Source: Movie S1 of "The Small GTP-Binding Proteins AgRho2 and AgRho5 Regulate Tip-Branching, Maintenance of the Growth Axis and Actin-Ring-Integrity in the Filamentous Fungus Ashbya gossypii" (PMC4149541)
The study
The authors delete or mutate the genes for the small GTP-binding proteins AgRho2 and AgRho5 and examine growth, hyphal shape, branching and actin.

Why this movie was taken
It is the time-lapse source for Figure 2A, which compares tip-branching (one growing hyphal tip dividing into two) in wild type and in the AgRHO2 deletion strain (ΔAgrho2). It is phase contrast, with no fluorescent marker: hyphae are seen as outlines, often with bright halos. The layout is seven separate fields in a grid of four columns by two rows; the eighth position (bottom right) is empty and black. The panels carry no strain labels, so which are wild type and which are ΔAgrho2 is not certain; the text refers to the movie mainly for the deletion mutant. Brightness differs between panels. No clock is printed and the frame interval is not stated. A white scale bar in the top-left panel has no label; the bar in Figure 2A is 20 µm, probably the same.

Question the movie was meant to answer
How do hyphal tips grow and branch over time, and does this differ between fields, in timing, position or shape?

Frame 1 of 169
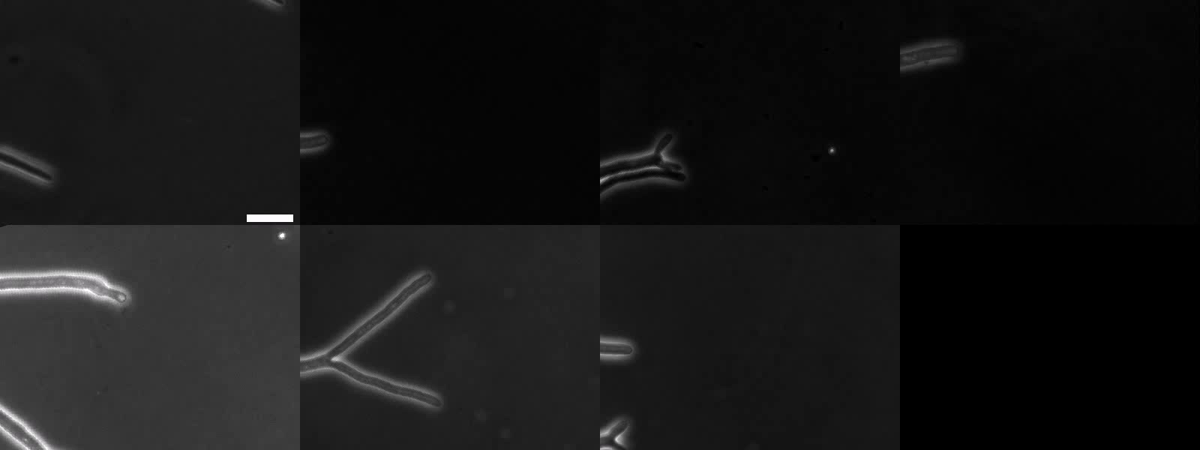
Each hypha is a multinucleate, walled tube that lengthens only at its apex. From other work in *Ashbya*, this growth depends on Cdc42, other Rho proteins and effectors such as Spa2 and the formin Bni1 (PMC7558398), and actin cables probably deliver secretory vesicles to the tip. The vesicles add membrane and wall-building enzymes while turgor pushes the soft apical wall outward; behind it the wall stiffens and the tube keeps its width. Young mycelia branch from their flanks, whereas mature hyphae, reported at about 200 µm per hour, branch mainly by tip splitting (PMC7558398), probably because the apical machinery divides into two sites. Rho-type GTPases such as AgRho2 could influence that split through actin or wall synthesis, so the test is whether its loss changes when, where or in what shape tips divide.

At the start the hyphae are at different stages. Several are single, blunt, even-width tubes, as expected of one stable growth site. One has already divided into two long daughters of similar length and width, so both sites stayed active. Another bears two short, unequal daughters beside a separate hypha, probably a recent division, and a small fork shows at the edge of a further field. In one more field the hypha narrows abruptly behind its apex, perhaps because growth slowed and restarted from a smaller site. A single frame cannot show which tips are growing, and strain is unknown.

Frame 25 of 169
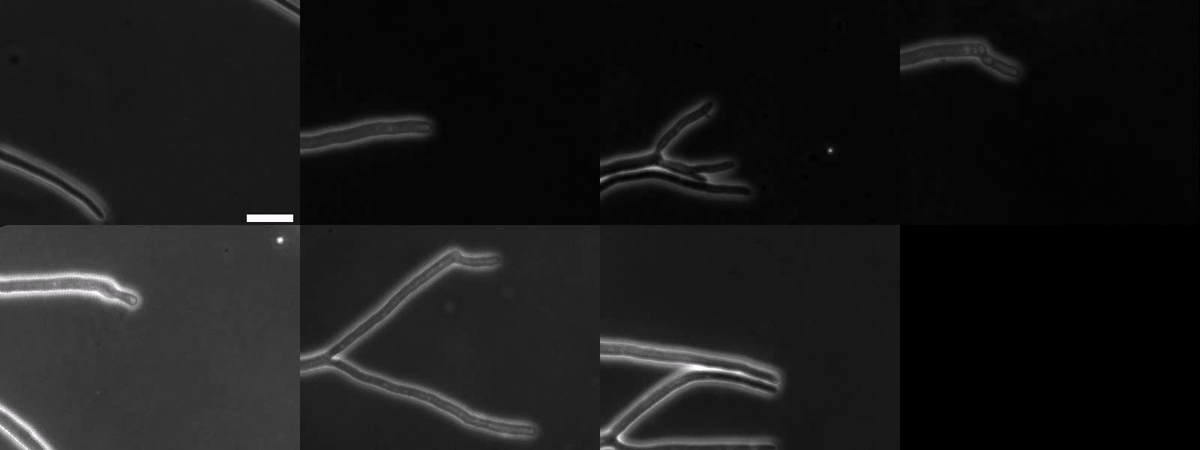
Most apices stay polarised and keep lengthening, but in two fields the growth axis breaks. There one hypha, and one daughter of the existing fork, slow to a blunt end, then send out a narrower tube at an angle from the apex. The old axis is abandoned. Probably the vesicle-delivery site weakened and re-formed smaller and off-centre; a division in which only one site survived would look similar at first. The hypha that already narrowed behind its tip hardly extends: its end shifts forward by about 4 µm if the bar is 20 µm, but neck and tip move together, so older hypha behind them is bending or being pushed along.

The recently divided hypha adds a third tube. Its lower daughter first pauses, continues as a narrower tube, then sprouts a second tube beside that old tip, against the separate hypha. This is sequential branching rather than one apex splitting three ways. In the fastest field a daughter of the small fork meets a neighbouring hypha and turns to run beside it, probably deflected by contact; both tips and the fork's other daughter now lie almost level, well inside the field.

No single tip has yet made a symmetrical Y. Each image is held for about eight frames in playback, so brief stillness need not mean growth arrest.

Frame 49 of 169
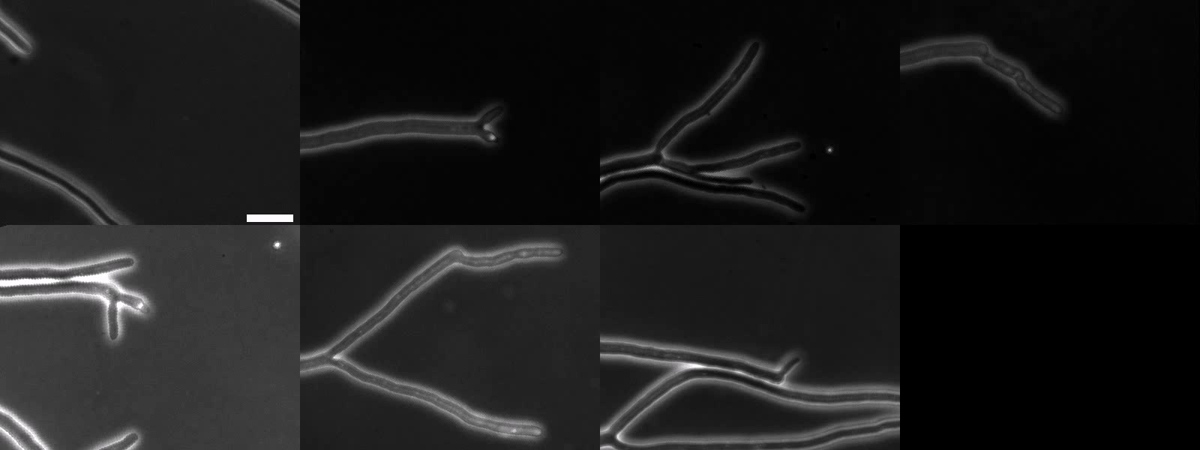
Apices now divide, stall or restart in different fields. One blunt tip sends out two short, narrow tubes in a fork, the first clear division of a single apex here. It was still advancing one image earlier, and the advance drops from about 15 to 9 µm per image (if the bar is 20 µm) as it forks, so the apex probably splits while slowing rather than after a full stop. The daughters are thinner than the parent and unequal: the upper leads and the lower hardly grows.

A true pause occurs where two hyphae run side by side. The upper tip stays put while its neighbour grows well past it, then a thin tube emerges at an angle, away from the neighbour. Contact may contribute, but isolated tips also stall.

The constricted hypha sends a side branch almost perpendicularly from just behind its neck. By the end of the interval its own apex also restarts: a thin new end pushes out beyond the rounded old tip, where a phase-bright body sits, so two sites are now active. A separate hypha slides along its flank and grows past.

The original fork's lower daughter stops early in the interval, as phase-bright patches appear inside its end; its bent sister keeps extending. Healthy-looking tips coexist with these, so nutrient shortage alone is unlikely.

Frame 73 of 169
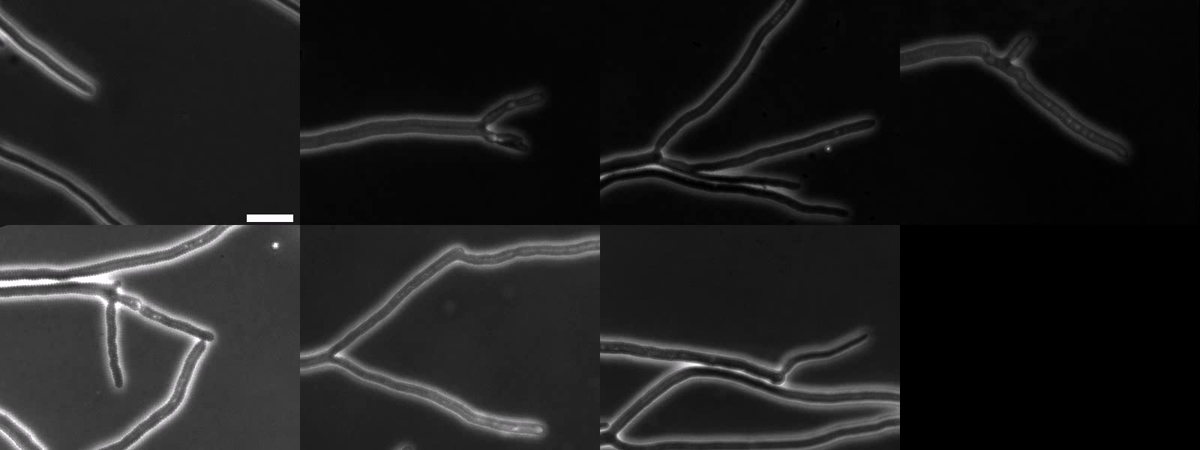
Stalled apices now recover, mostly through the narrower sites set up earlier. In the forked hypha the upper daughter pauses with a phase-bright body at its tip, then continues beyond it, while the lagging lower daughter elongates and gains a second tube from near its base. Neither site has outcompeted the other. The thin tube from the paused tip beside its neighbour also lengthens. In the field where one bent hypha abandoned its old axis, the new tube advances and a second branch emerges near its base, so that region can still polarise. This looks like delayed, sequential branching rather than one apex splitting cleanly.

The constricted hypha extends from its restarted apex alongside its perpendicular branch, so both sites remain active. Its neck persists, as expected if older wall is not remodelled. A small bump opposite the branch base may be another site. A hypha from below has just met its flank near the tip; fusion cannot be judged.

The sequentially branched hypha keeps three growing tubes, with the separate hypha still beside them. The original fork's lower daughter remains arrested while its sister leaves the field, so arrest is local to that tip.

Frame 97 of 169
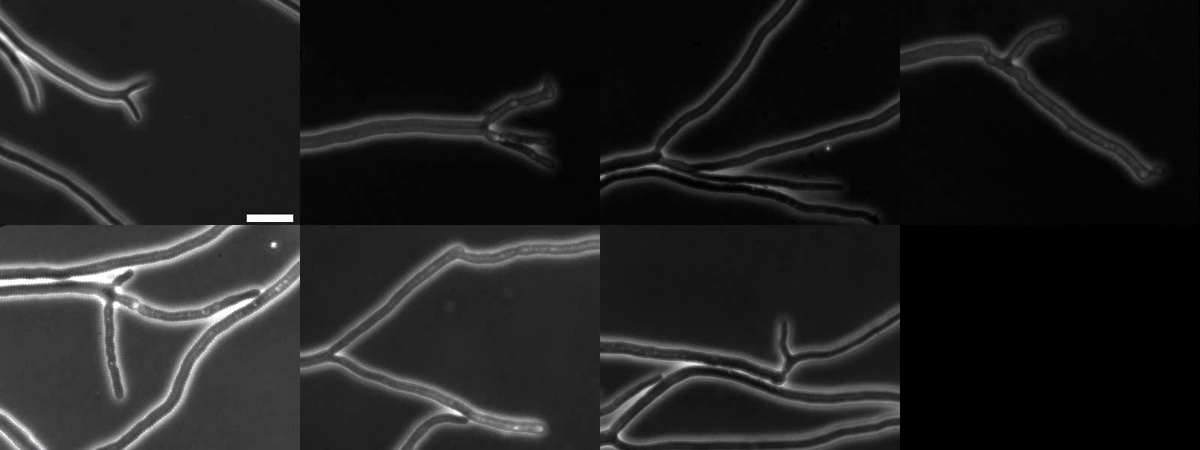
An even apical split now occurs. A hypha that entered its field as a single tip slows, from about 10 to 6 µm per image if the bar is 20 µm, and forks at its apex into two short, nearly equal daughters: the most symmetrical Y from a single apex so far. The daughters are thinner than the parent, so the delivery machinery was probably shared between two smaller sites. In the earlier forked hypha, the two tubes of the lower daughter separate at their ends and extend, while the upper apex pauses and starts to turn. The bent hypha's leading tip also stops, with a phase-bright body in it, and forms one small knob to the side, resembling its earlier re-aiming.

The constricted hypha did not visibly fuse with its visitor: it was bent aside, and the visitor slid past and grew on, probably showing turgor-driven pushing. Its basal bump becomes a third short tube, then stalls.

The angled tube from the paused tip beside its neighbour gains a branch near its base. The arrested fork daughter stays still; a hypha now touches its flank, too late to explain the arrest.

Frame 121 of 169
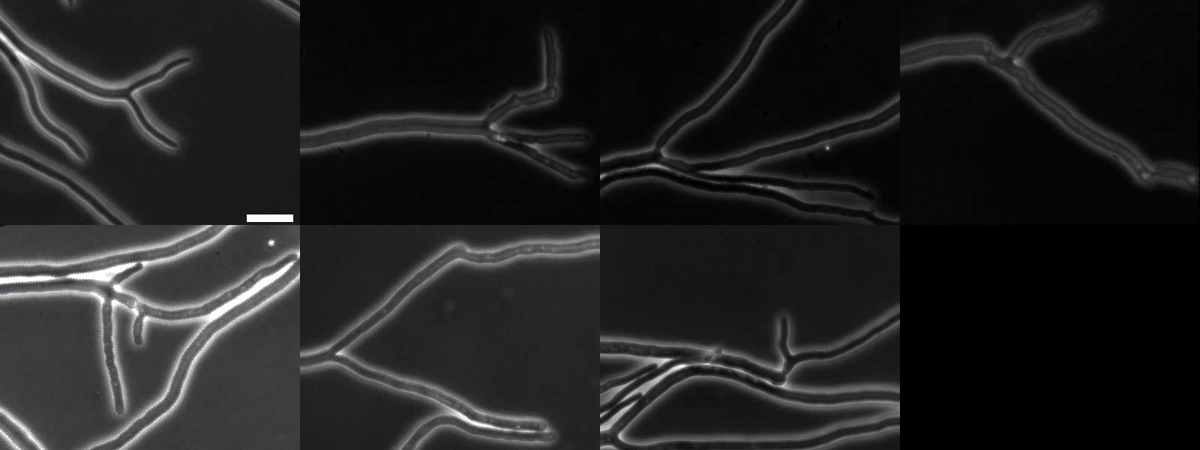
The symmetrical Y becomes a stable division: both daughters lengthen severalfold, stay nearly equal and keep an even width apart from a slight kink in one. Two apical sites can therefore share vesicle supply without one starving the other. Another tube beside the Y also advances; it enters from the field edge, so whether the same parent feeds it cannot be seen.

Elsewhere tips recover by re-aiming. In the earlier fork, the upper apex sends out one tube almost perpendicular to its old axis, while the two tubes of the lower daughter both extend. The bent hypha's knob also yields one angled tube. Such sharp turns probably mean that the polarity site dispersed and re-formed off-centre.

Old stall sites also make branches. The constricted hypha leads on along its neighbour, and a new short branch grows beside the phase-bright body where its apex had restarted. A bump likewise forms on the earlier fork's upper daughter where that tip had paused. Leftover polarity or wall material might mark these places, which is only a guess.

The arrested fork daughter does not visibly grow while the touching hypha reaches just past its end, so conditions there still permit growth. The short branch on the angled tube stays still. In that crowded field a hypha that had entered from the edge and followed the fork's daughter now crosses the neighbouring hypha without stopping.

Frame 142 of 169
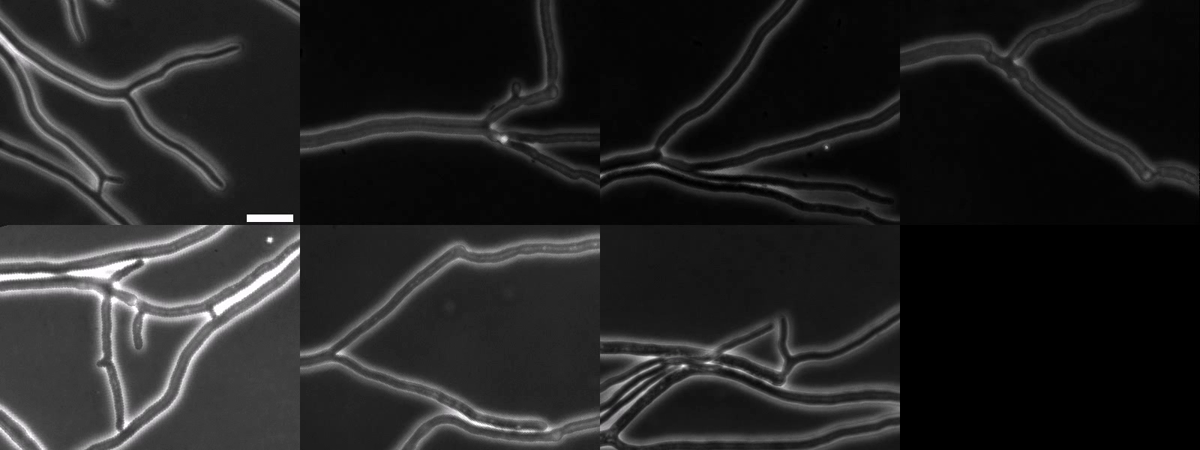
Apical splitting happens again, this time in the tube beside the symmetrical Y. Its tip slows and turns blunt and notched before two short, narrower daughters appear; one reaches the neighbouring hypha, the other points away. The visible notch before outgrowth suggests that the single site broke into two within a slowing apex. Nearness to the neighbour may have contributed, but the earlier Y split in open space. That Y's daughters keep lengthening, so its division remains stable.

Older, non-apical regions are also repolarising. On the earlier fork's upper daughter, the bump at its former pause site swells into a rounded bud that then hardly grows, and the constricted hypha's perpendicular branch gains a flank bump as its tip meets another hypha. From a kink in the constricted hypha a short branch grows straight across to its neighbour and spans the gap.

The hypha touching the arrested fork daughter also stalls, just beyond that daughter's end, then continues as a narrower tube at an angle, leaving a blunt bulge. The arrested daughter itself remains still.

The hypha that crossed its neighbour grows on until it reaches the static branch of the angled tube. Phase contrast shows these contacts but not whether cytoplasm is shared.

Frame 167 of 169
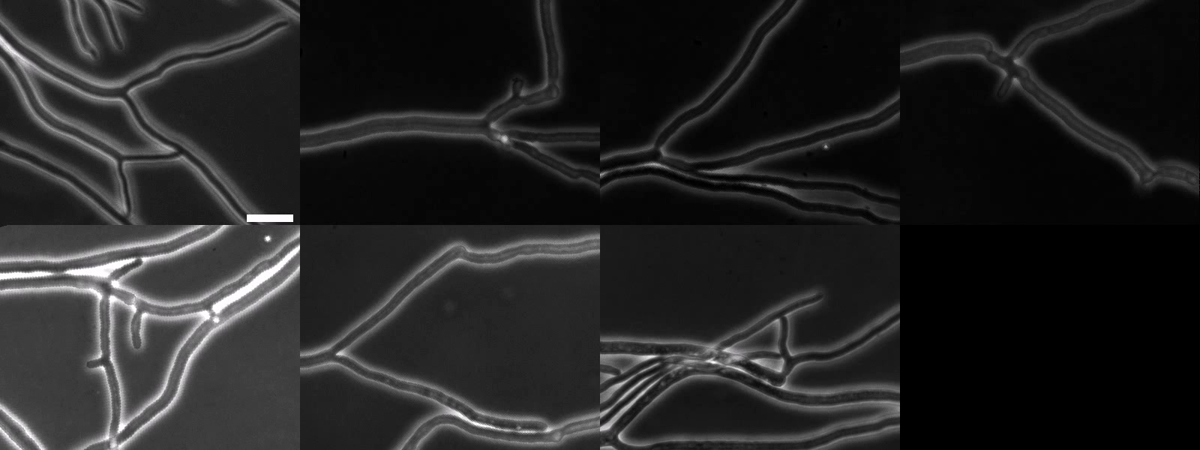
The apical split in the tube beside the Y proves productive: both daughters elongate instead of one outcompeting the other. The one pressing on the lower neighbour roughly trebles in length while the fork is displaced away from that neighbour by about 11 µm, if the bar is 20 µm; the Y's junction nearby hardly moves. Its growth, probably driven by turgor, therefore seems to push its own parent back. The other grows across open space and reaches the flank of the earlier Y's daughter, its tip curving slightly there. It arrives only in the latest image, so whether contact stops it cannot be judged.

Contact does not always stop a tip. The hypha that had reached the angled tube's static branch grows well past it, while the static branch does not resume.

Older regions continue to polarise. The bent hypha sends out a short third branch near the base of its re-aimed tube, opposite the second, and the flank bump on the perpendicular branch becomes a short tube. The rounded bud barely grows and the arrested fork daughter stays still, so site formation does not guarantee sustained extension. Where the constricted hypha's short cross-branch abuts its neighbour, a phase-bright spot appears in the neighbour and persists. This could be a local response to contact or the start of a connection; nothing here reports shared cytoplasm. Without strain labels, none of these differences can be assigned to AgRho2 loss.

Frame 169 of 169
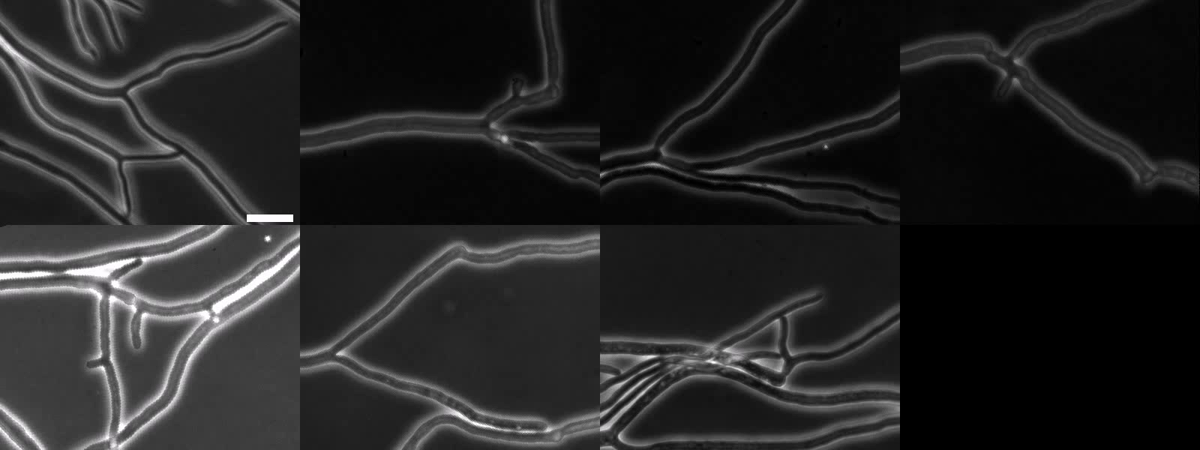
These last frames hold one and the same image, so they say nothing about growth or arrest. It therefore stays open whether the daughter that reached the earlier Y's flank has really stopped.

The final network keeps a record of past polarity decisions, because the stiffened wall behind each apex holds its shape. The constricted hypha still has its narrow neck, and the re-aimed tubes keep their sharp bends and shoulders.

Over the whole movie, tips divided or changed course in two main ways: a slowing apex forked into two, sometimes evenly, with both daughters growing on; or a tip stalled and restarted as a narrower tube, often off-centre, and some of these stall sites later made branches. The second pattern probably reflects a growth site that dispersed and re-formed. In *Candida*, losing the Bud1 regulator Bud2 leaves hyphae that keep extending but steer erratically, with the Spa2 polarisome unstable in the apex (PMC2728830); polarity or actin markers would be needed to test anything similar here. Whether AgRho2 loss favours either pattern cannot be judged without strain labels and a time scale.

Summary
*Ashbya* hyphae extend by apical growth: polarity proteins keep one site active, vesicles probably arrive along actin cables, turgor expands the soft wall, and the wall behind stiffens. At frame 1 four hyphae ended as single tips and three forks already existed. By frame 25 two apices had stalled and restarted as narrower tubes at an angle, and a young fork's lower daughter had branched again. By frame 49 a slowing tip had produced two thin, unequal daughters, a hypha narrowed behind its apex had branched almost perpendicularly and restarted its own tip, and one daughter of the long original fork had stopped for good. Most new sites were extending by frame 73. The most symmetrical Y formed around frames 82 to 90 and both its daughters lasted; a tube beside it split around frames 130 to 138. From about frame 98, former stall sites and older flanks also made branches, some of which stayed short. In crowded fields, hyphae followed, crossed or pushed one another. Stalls and re-aiming probably reflect growth sites dispersing and re-forming, but no polarity marker shows this.

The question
The movie answers this partly. It shows how tips branch: by near-equal splitting of a slowing apex (frames 82 and 130), by an unequal fork of a slowing apex (frame 34), or by stalling and off-centre regrowth, sometimes with later branches (frames 10 to 97). Flank branches appear too, although mature wild-type *Ashbya* is reported to branch mainly by tip splitting (PMC7558398). Fields differ in timing, position and shape: the symmetrical Y has even daughters, whereas other fields have kinks, shoulders and sequential branches. Whether AgRho2 loss causes these differences is not answered, because the panels carry no strain labels, each field holds few tips, and the frame interval is unknown. The movie holds only 22 distinct images, and tips leave the fields, so growth rates per hour cannot be given.

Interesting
1. One fork daughter stopped by about frame 26 and stayed still to the end, while its sister grew on. Another hypha touched it only around frame 90. This suggests a local loss of growth rather than starvation. The arrest is clear, but its cause is uncertain; a septum or light damage is possible. Polarisome and actin markers, a septum stain and lower light doses would separate these.

2. Former stall sites later made branches. The constricted hypha (frame 98) and the upper daughter of another fork (frame 106) each produced an outgrowth beside the phase-bright body left where the tip had paused. Leftover polarity or wall material could mark the spot, but two clear cases may be coincidence. Following a polarisome marker through stall and branching would test it.

3. New tubes often start narrower than their parent, both after stalls and in the Y. Smaller delivery sites or divided vesicle supply could explain this. I am confident of the narrowing, less so of the cause. Compare width with the size of a fluorescent polarisome or vesicle marker, by strain.

4. A daughter pressing on a neighbour appears to push its own fork away by about 11 µm, if the bar is 20 µm (frames 142 to 167), and one hypha bent another before frame 97. Turgor-driven force is moderately likely; field drift is excluded by the nearly still Y beside it, but bending elsewhere could contribute. Growing tips against calibrated flexible barriers, with osmotic shifts, would test it.

